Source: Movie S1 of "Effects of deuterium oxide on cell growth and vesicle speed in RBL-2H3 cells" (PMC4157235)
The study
The authors culture RBL-2H3 cells (a rat mast cell model) in medium with or without heavy water, measure growth and DNA content, and track vesicles near the cell surface, with or without a microtubule-destabilizing drug.

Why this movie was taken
It tests whether the lipophilic membrane dye DiI can be used to label secretory vesicles. Cells grown without added heavy water were loaded with IgE, stained with DiI and settled on glass. DiI (shown in grey) labels all cell membranes; TIRF excites only about the 200 nm nearest the glass, and the authors treat spots of about resolution-limit size as vesicles. Per the caption, top row: a cell before adding the multivalent antigen DNP-BSA (left), and about 20 min (middle) and 26 min (right) after; bottom row: an unstimulated cell at 0, 20 and 26 min. Time zero is about 5 min after contact with the glass. Taken at 20 frames/s; each panel has its own clock (min:s) and covers about 25 s, all played side by side. Scale bars 3 µm.

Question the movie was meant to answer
How do DiI-labelled spots near the glass behave over time in the antigen-treated and the unstimulated cell?

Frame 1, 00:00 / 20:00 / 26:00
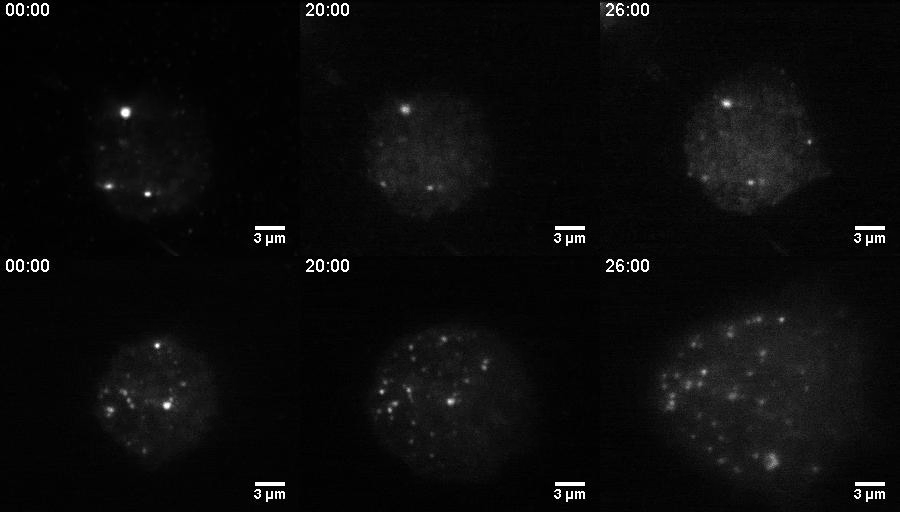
RBL-2H3 mast cells store mediators in secretory granules and carry surface FcεRI receptors, here loaded with IgE. From other work, a multivalent antigen such as DNP-BSA crosslinks these receptors, and Syk signalling and calcium entry then drive granules, delivered partly along microtubules, to fuse with the plasma membrane. DiI labels all membranes, so a spot within about 200 nm of the glass could be a granule or an endosome that has internalised dye. The movie tests whether such spots move, appear or vanish as secretory vesicles should.

Before antigen, the top cell already holds a few bright spots on a faint basal membrane. At 20 and 26 min spots remain in similar places, probably the same structures, so these had not all been released. Its membrane haze stands out more, and by 26 min one edge is drawn into a point, with only modest spreading. The unstimulated cell starts with more spots; its footprint widens from roughly 12 µm to over 20 µm as it spreads, and more spots lie near the glass, probably because more of the cell now lies within TIRF range. Spot number therefore cannot by itself report secretion, and a still frame cannot show fusion or transport.

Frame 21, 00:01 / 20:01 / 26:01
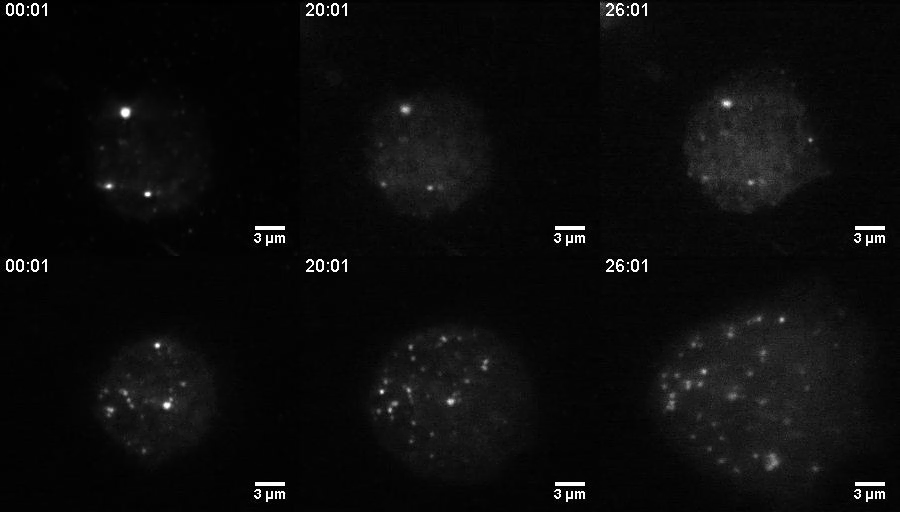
Over this one second, both cells hold their brightest DiI-labelled spots in place to within about 0.2 µm, before and after antigen. In RBL-2H3 cells, granules tracked at the periphery after antigen moved at about 0.5 µm/s, while many interior ones did not move [PMC8939832], so steady transport of a bright spot would have shown here. These structures are therefore probably tethered, either docked at the basal membrane or caught in cortical actin, although a motor-bound vesicle can also pause this long. One small spot is the exception. In the antigen-treated cell at 26 min, beside the drawn-out edge, it wanders over about 0.5 µm yet ends only about 0.2 µm from where it began, which fits a vesicle loosely confined rather than carried.

No spot bursts and spreads into the surrounding membrane, as DiI should if a vesicle collapsed fully into it, so there is no visible fusion here. One second is too short to rule out rarer release. The large irregular patch in the unstimulated cell at 26 min keeps its outline; it is too big for a single resolution-limited vesicle and may be a vesicle cluster or a membrane fold.

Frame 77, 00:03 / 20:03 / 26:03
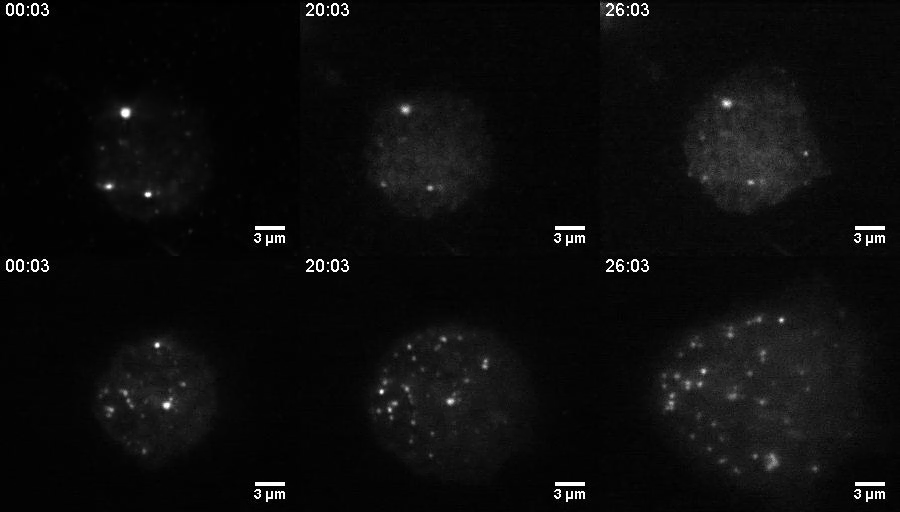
In the antigen-treated cell at 26 min, the small DiI-labelled spot beside the drawn-out edge shifts from local wandering to net travel. It wanders within about 0.4 µm for just over a second, then moves roughly 1.5 µm in about 1.5 s, as much inward from the margin as toward the point. It does this in steps, with a jump of 0.5 µm in about 0.2 s, a pause with inward drift, and a second jump. The average of about 1 µm/s would suit kinesin or dynein on a microtubule, but the uneven, bending path fits that less well. Its step-to-step wandering corresponds to a diffusion coefficient near 0.09 µm²/s, which would typically carry it about 0.7 µm in this time, so diffusion in a soft cortex could also produce the move. The cell outline stays put, so the edge did not drag the spot.

The spot stays compact and visible, so it moved rather than fused. On the other flank of the point a dimmer spot flickers for a few tenths of a second, probably a vesicle briefly entering the evanescent field. The bright spots in both cells remain in place.

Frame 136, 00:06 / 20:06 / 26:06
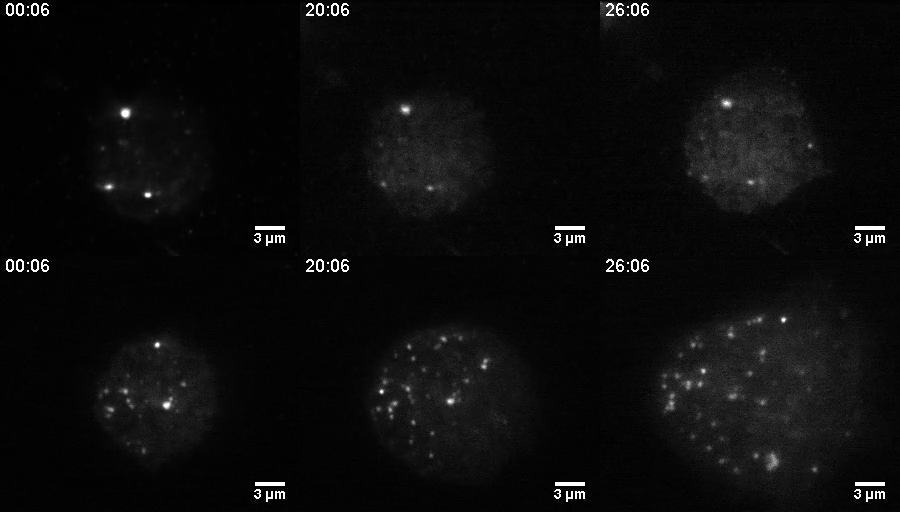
In the antigen-treated cell at 26 min, the vesicle that had just moved inward beside the pointed edge pauses, then turns back. For about two seconds it only jitters within a few tenths of a micrometre; in the last three quarters of a second it moves roughly 0.85 µm, outward toward the margin as much as away from the point. It thus partly retraces its earlier path. Opposing motors such as kinesin and dynein sharing one vesicle could do this. A vesicle diffusing within a confined patch of cortex would do it too, because its steps show no memory of direction beyond about a tenth of a second. The path alone does not favour motors.

The return weakens any reading of the first move as committed delivery to a release site: the vesicle stays compact and keeps its DiI, so it has not visibly fused. Most other spots, in both cells, hold their positions, including the antigen-treated cell's brightest ones, consistent with stable tethering.

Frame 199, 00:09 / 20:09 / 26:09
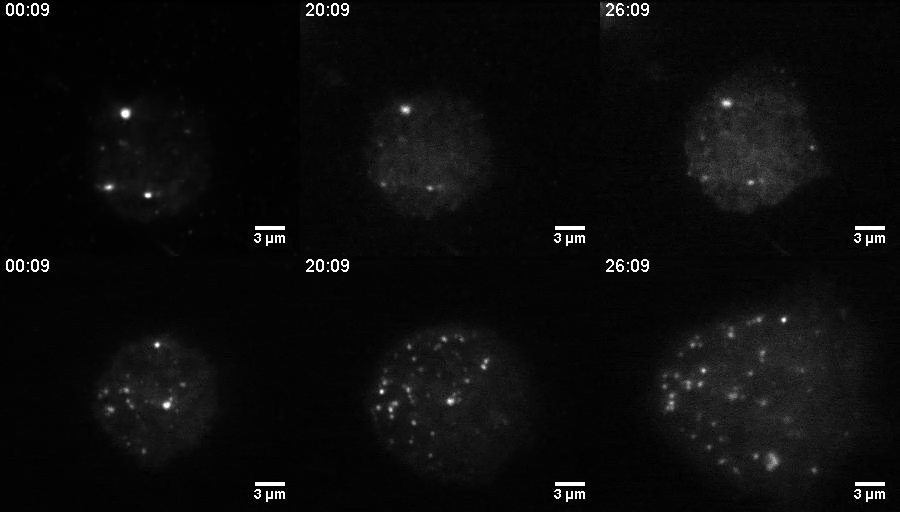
In the antigen-treated cell at 26 min, the mobile vesicle keeps wandering without a fixed track. It steps about 0.7 µm back toward the pointed edge within half a second, shifts a similar distance outward across that path within the next half second, and reaches about 1 µm nearer the point than where it began. It rests there for nearly a second, at its brightest for this interval, then drifts back and ends about 0.4 µm from its start. The sideways step does not fit shuttling on one microtubule, so confined diffusion within the cortical actin mesh now looks the simpler reading, although motors pulling on crossing microtubules could also produce it; the drug-treated cells would help separate these. The brighter rest suggests the vesicle sits closer to the glass when it is held. It stays compact and keeps its DiI, so it has not visibly fused.

The bright spots elsewhere, in both cells, hold position with only small jitter, and none bursts. Over three seconds, antigen has thus produced no visible release at this surface.

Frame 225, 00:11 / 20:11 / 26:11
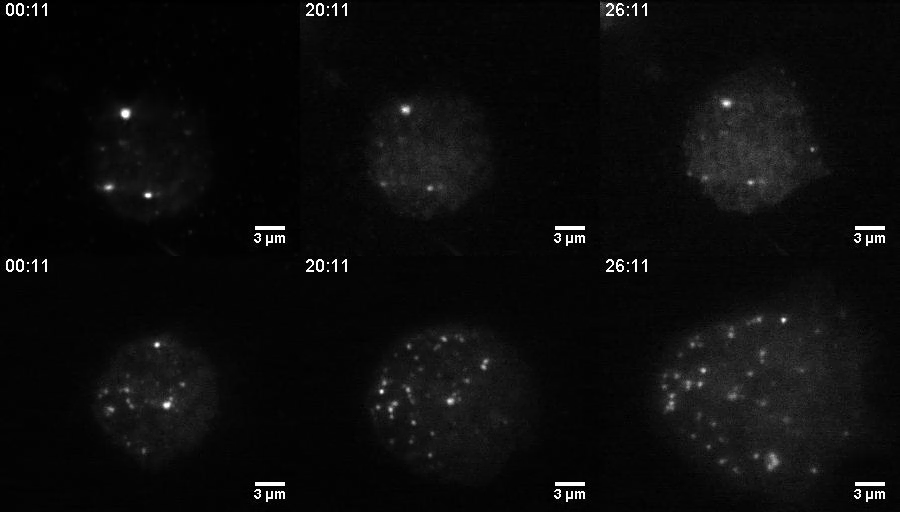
In the antigen-treated cell at 26 min, the mobile vesicle stays confined to a small zone beside the pointed edge. It drifts roughly 0.5 µm along the margin away from the point, rests there for about half a second, then steps a similar distance back within the last quarter second, ending about 0.2 µm from where it started. This back-and-forth with almost no net travel supports a vesicle held on a loose tether or inside a pocket of cortical actin. The late step, near 2 µm/s, is abrupt enough that a brief motor pull, or a tether or microtubule snapping back, remains possible. One step cannot separate these.

The vesicle stays compact, so it still shows no fusion. Nearly all other DiI-labelled spots, in both cells, keep their positions and none bursts. Staying put is thus the common state with or without antigen, and this interval shows no antigen-specific change in transport or release.

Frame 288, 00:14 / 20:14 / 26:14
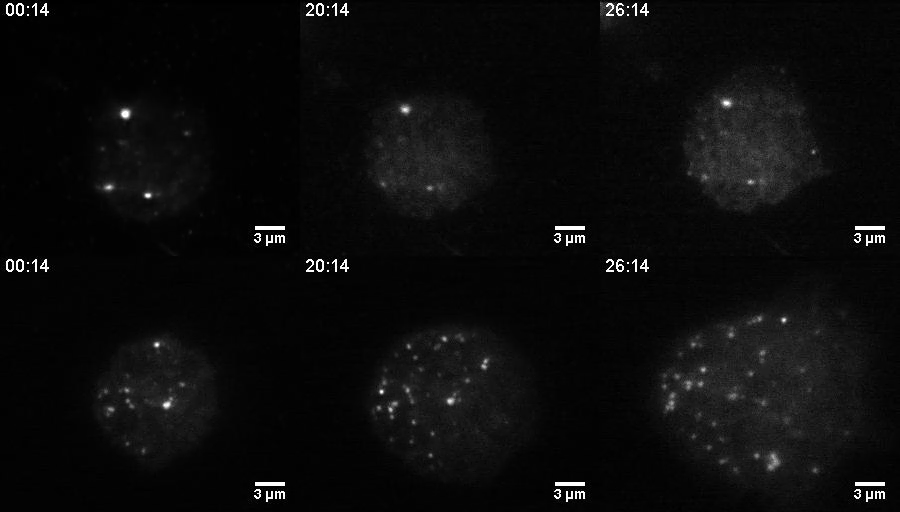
In the antigen-treated cell at 26 min, new DiI-labelled spots begin to flash into view while the mobile vesicle keeps swinging beside the pointed edge. At 26:12 a compact spot appears within a tenth of a second on the far side of the point, about 3 µm from the mobile vesicle, and is gone about 0.3 s later. At 26:13 a spot shows again about 1 µm away, flickers and jumps over several tenths of a micrometre for most of a second, then vanishes. At 26:14 another appears on the opposite margin of the cell for less than half a second. Each leaves no DiI halo, so vesicles probably came within the evanescent field and left it; the return close to the same place fits one vesicle bobbing in depth better than repeated fusion. Release with DiI too diluted to see is not excluded.

The mobile vesicle moves back and forth over about 0.8 µm along the margin and ends about 0.4 µm nearer the point, still compact, which fits confined wandering rather than docking.

No such flashes appear in the unstimulated cell, where spots keep their arrangement.

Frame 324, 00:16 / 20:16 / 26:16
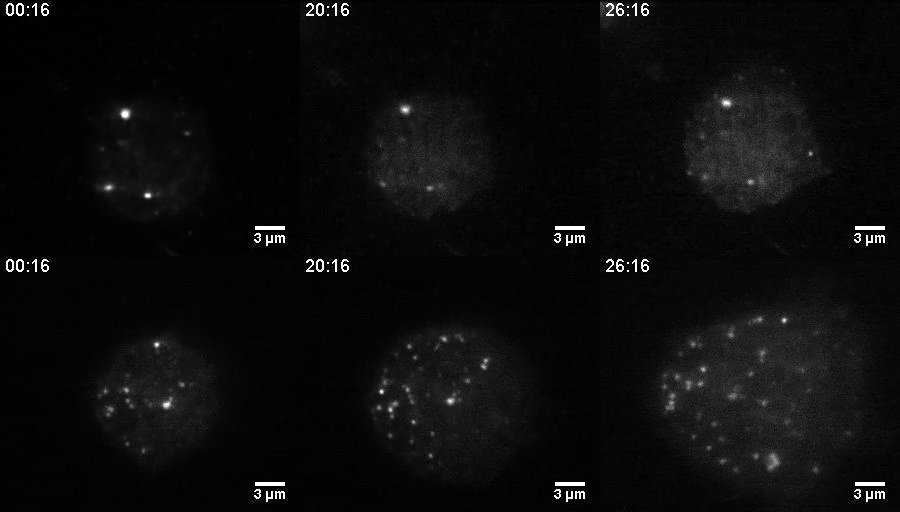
In the antigen-treated cell at 26 min, vesicles keep coming briefly within reach of the evanescent field around the cell. At about 26:15 a spot flashes for half a second near the margin opposite the point, about 1 µm from the flash seen there a second earlier, and may be the same vesicle returning. A second, blurrier spot lights up at another stretch of margin and stays for about a second. Both come and go without a spreading halo, so movement toward and away from the glass explains them better than full collapse into the plasma membrane, though a quick or partial release could be missed. From other work, antigen opens gaps about 1 µm wide in the cortical actin of RBL cells, where granules are then secreted [PMC6405992]; such gaps could let vesicles approach here, but actin is not labelled.

The mobile vesicle holds within about 0.3 µm for most of these two seconds, then moves roughly 0.4 µm inward. It stays compact, still loosely confined. The bright spots in both cells keep their arrangement, including the clustered ones in the unstimulated cell at 26 min.

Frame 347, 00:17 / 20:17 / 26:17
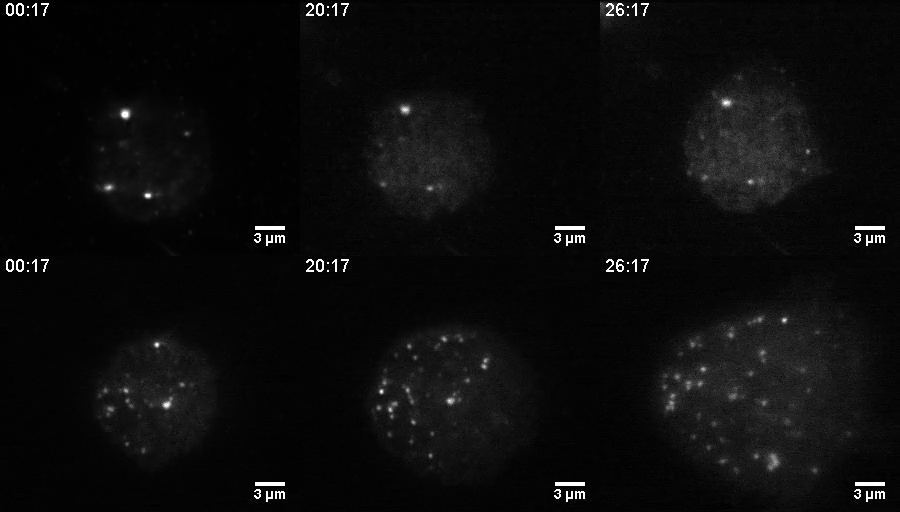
In the antigen-treated cell at 26 min, a vesicle that had faded from the margin comes back: after about half a second out of view, a spot reappears within about 0.3 µm of the same place and stays lit. A vesicle that had collapsed into the membrane could not return, so this spot more probably moves in depth at a fixed site, unless a second vesicle uses the same place. A dimmer spot also flickers well inside the footprint for nearly a second, so these visits are not limited to the margin.

The mobile vesicle keeps exploring its small pocket beside the pointed edge. It drifts about 0.5 µm along the margin away from the point, gives most of that back within about 0.3 s, and ends about 0.3 to 0.4 µm from where it started. The quick return shows no new run and fits a vesicle rattling within cortical actin or on a flexible tether better than steady motor transport or firm docking.

The vesicle stays compact and keeps its DiI. The long-held spots in both cells keep their places and none bursts.

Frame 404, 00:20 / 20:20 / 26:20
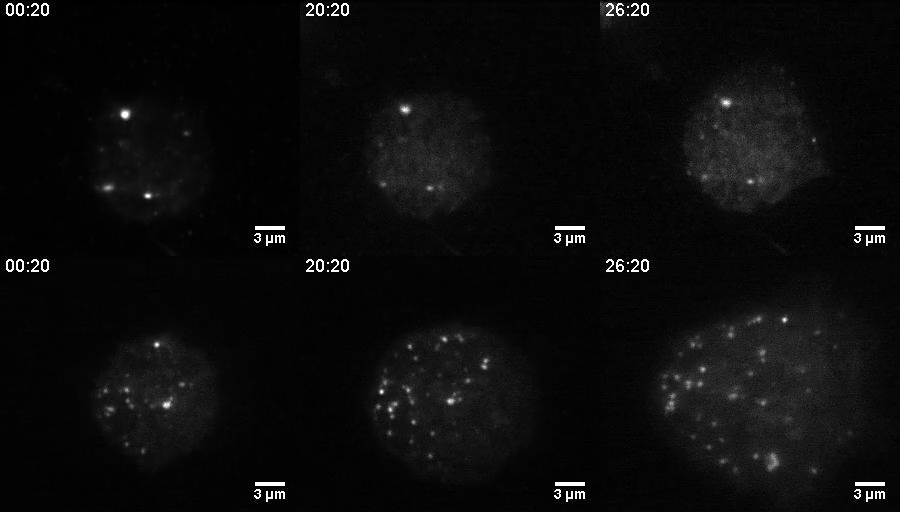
In the antigen-treated cell at 26 min, the mobile vesicle leaves its small pocket and ends about 1.2 µm away, along the margin away from the point and outward. It first steps outward, covers roughly 0.7 µm in under a second, then slows over the last 1.5 s without turning back. The pocket was therefore only a temporary trap. Diffusion through loosened cortical actin or a brief motor pull could both do this at such a modest speed.

Vesicle visits continue around it. Beside the point a spot shows for a moment, reappears, moves about 1 µm toward the opposite flank in under half a second and disappears, leaving only faint flickers. The spot that had returned at another margin fades too. At 26:19 a new spot switches on within about a tenth of a second well inside the footprint and stays in place, as a vesicle arriving at the membrane and being held there would. None shows a DiI halo. Freed lipid could disperse quickly, and retreat beyond the evanescent field would look the same, so fusion remains unproven. The bright, long-held spots in both cells stay put.

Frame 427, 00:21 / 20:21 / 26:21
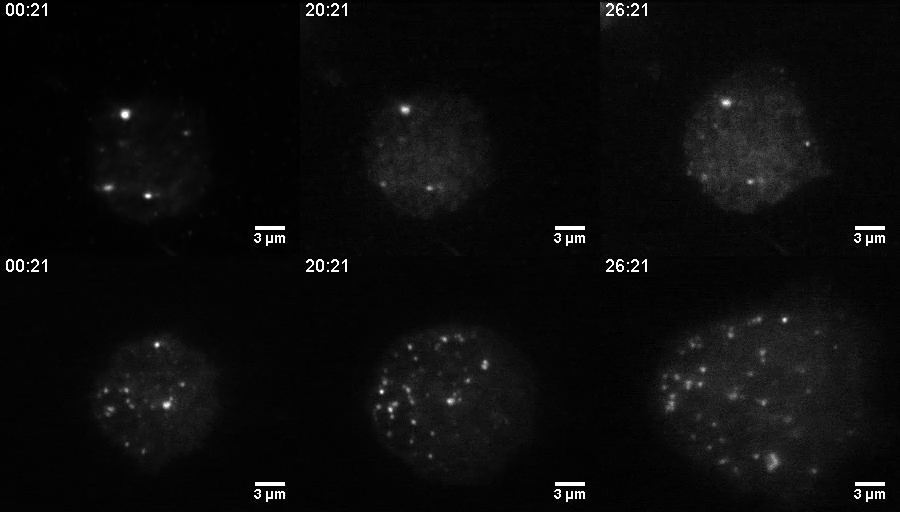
In the antigen-treated cell at 26 min, the mobile vesicle stops its drift along the margin and changes course twice. It rests for about 0.4 s, moves roughly 0.8 µm back toward the pointed edge over the next 0.35 s, then cuts about 0.65 µm inward and partly back within about 0.25 s and stops there. A single motor run along an edge microtubule cannot produce that sharp turn. The inward step averages about 2.6 µm/s, fast for kinesin in other cells, and a small vesicle diffusing in a loose part of the cortex makes occasional jumps of this size. Dynein bursts or a microtubule snapping sideways remain possible.

At the same time a compact spot flashes on for about 0.2 s on the side of the footprint away from the point, where none had rested, and two dimmer ones follow within a second. They leave no halo, so brief approach to the glass is more likely than full collapse. The mobile vesicle stays compact and keeps its DiI. The new spot held inside the footprint and the bright spots in both cells stay in place.

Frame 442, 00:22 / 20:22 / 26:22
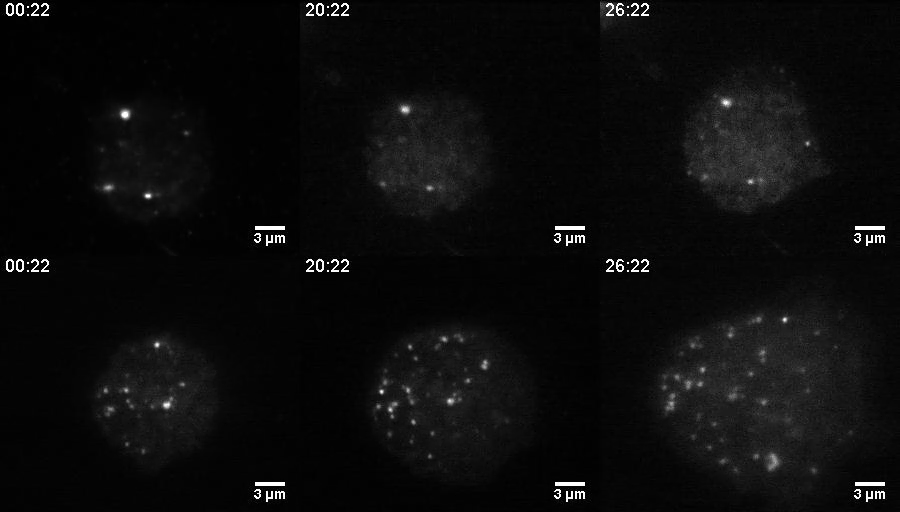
In the antigen-treated cell at 26 min, the mobile vesicle is held again after its fast inward step. Over roughly 0.7 s it stays within about 0.2 µm of where it stopped, still inside the margin; at its usual rate of wandering it would have spread about 0.5 µm in this time. It is also brighter than while it was moving, so it probably sits closer to the glass. Capture near the membrane by cortical actin, a tether or a docking contact would give both the stillness and the brightness, as could a motor stalled on a microtubule close to the glass, and these frames cannot say which.

The vesicle remains compact and keeps its DiI, so this stop is not visible fusion, and docking remains unproven. The spot lost beside the point does not return. Other bright spots, in both cells, hold their places and none bursts, so stable retention still dominates with or without antigen.

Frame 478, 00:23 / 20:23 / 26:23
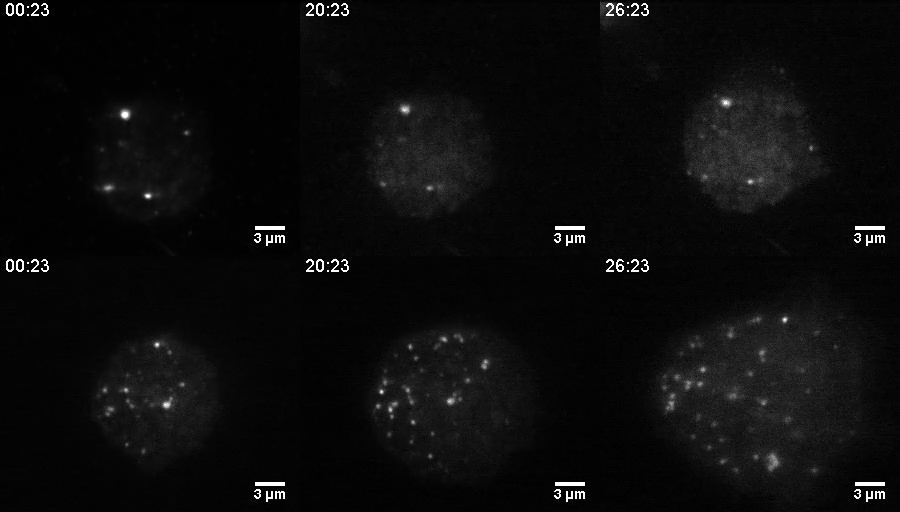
In the antigen-treated cell at 26 min, the mobile vesicle slips out of its latest resting place and drifts roughly 0.6 µm along the margin toward the pointed edge, slightly outward. Most of this takes about the first second, after which it wanders over a few tenths of a micrometre. The last note's capture was therefore short-lived or loose. A slow, short shift followed by another slow stretch fits a vesicle passing between pockets of cortical actin, or a brief weak motor pull; the path is too short to separate them. The vesicle ends dimmer but still compact, as it would slightly farther from the glass; no DiI spreads around it, so fusion is not visible.

The unstimulated cell is not static either. In its 0 min clip a new compact spot brightens over about a second beside the bright spot at its margin and then stays. Antigen is therefore not needed for a vesicle to arrive near the membrane, but this arrival is slower and longer-lived than the flashes in the antigen-treated cell. The other bright spots in both cells keep their arrangement.

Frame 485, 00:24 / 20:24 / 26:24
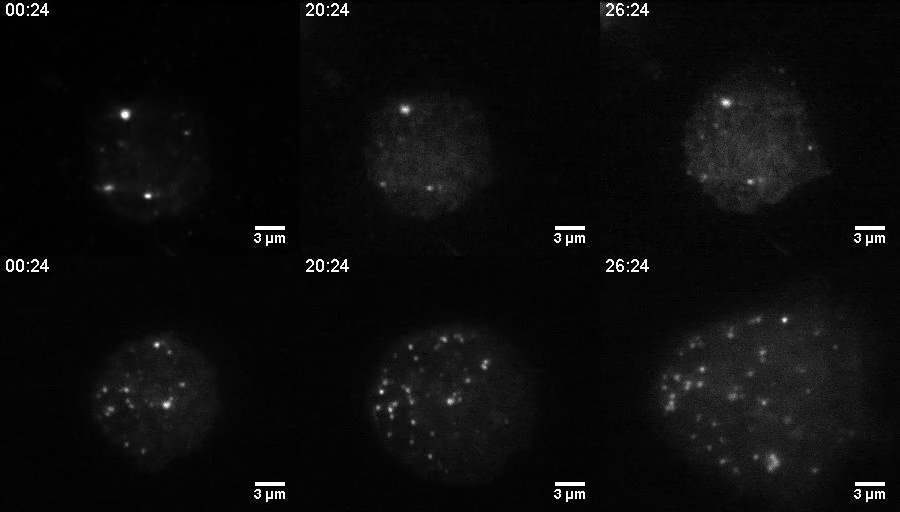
In the antigen-treated cell at 26 min, the mobile vesicle stays beside the pointed edge, drifting only about 0.2 µm inward in roughly a third of a second. It remains compact and slightly brighter than at the end of the last interval, so that dimming was a short excursion or flicker rather than the start of lasting retreat from the glass. This stretch is too brief to tell docking from capture by actin or a stalled motor.

The other bright DiI-labelled spots in both cells, including the crowded ones in the spread unstimulated cell, do not visibly move, and none bursts. Retention near the membrane therefore still dominates with or without antigen. The wandering vesicle and the brief visitors seen earlier show that some DiI-labelled spots move as vesicles do, but persistence and motion alone cannot establish that they are secretory granules, since endosomes could behave the same way.

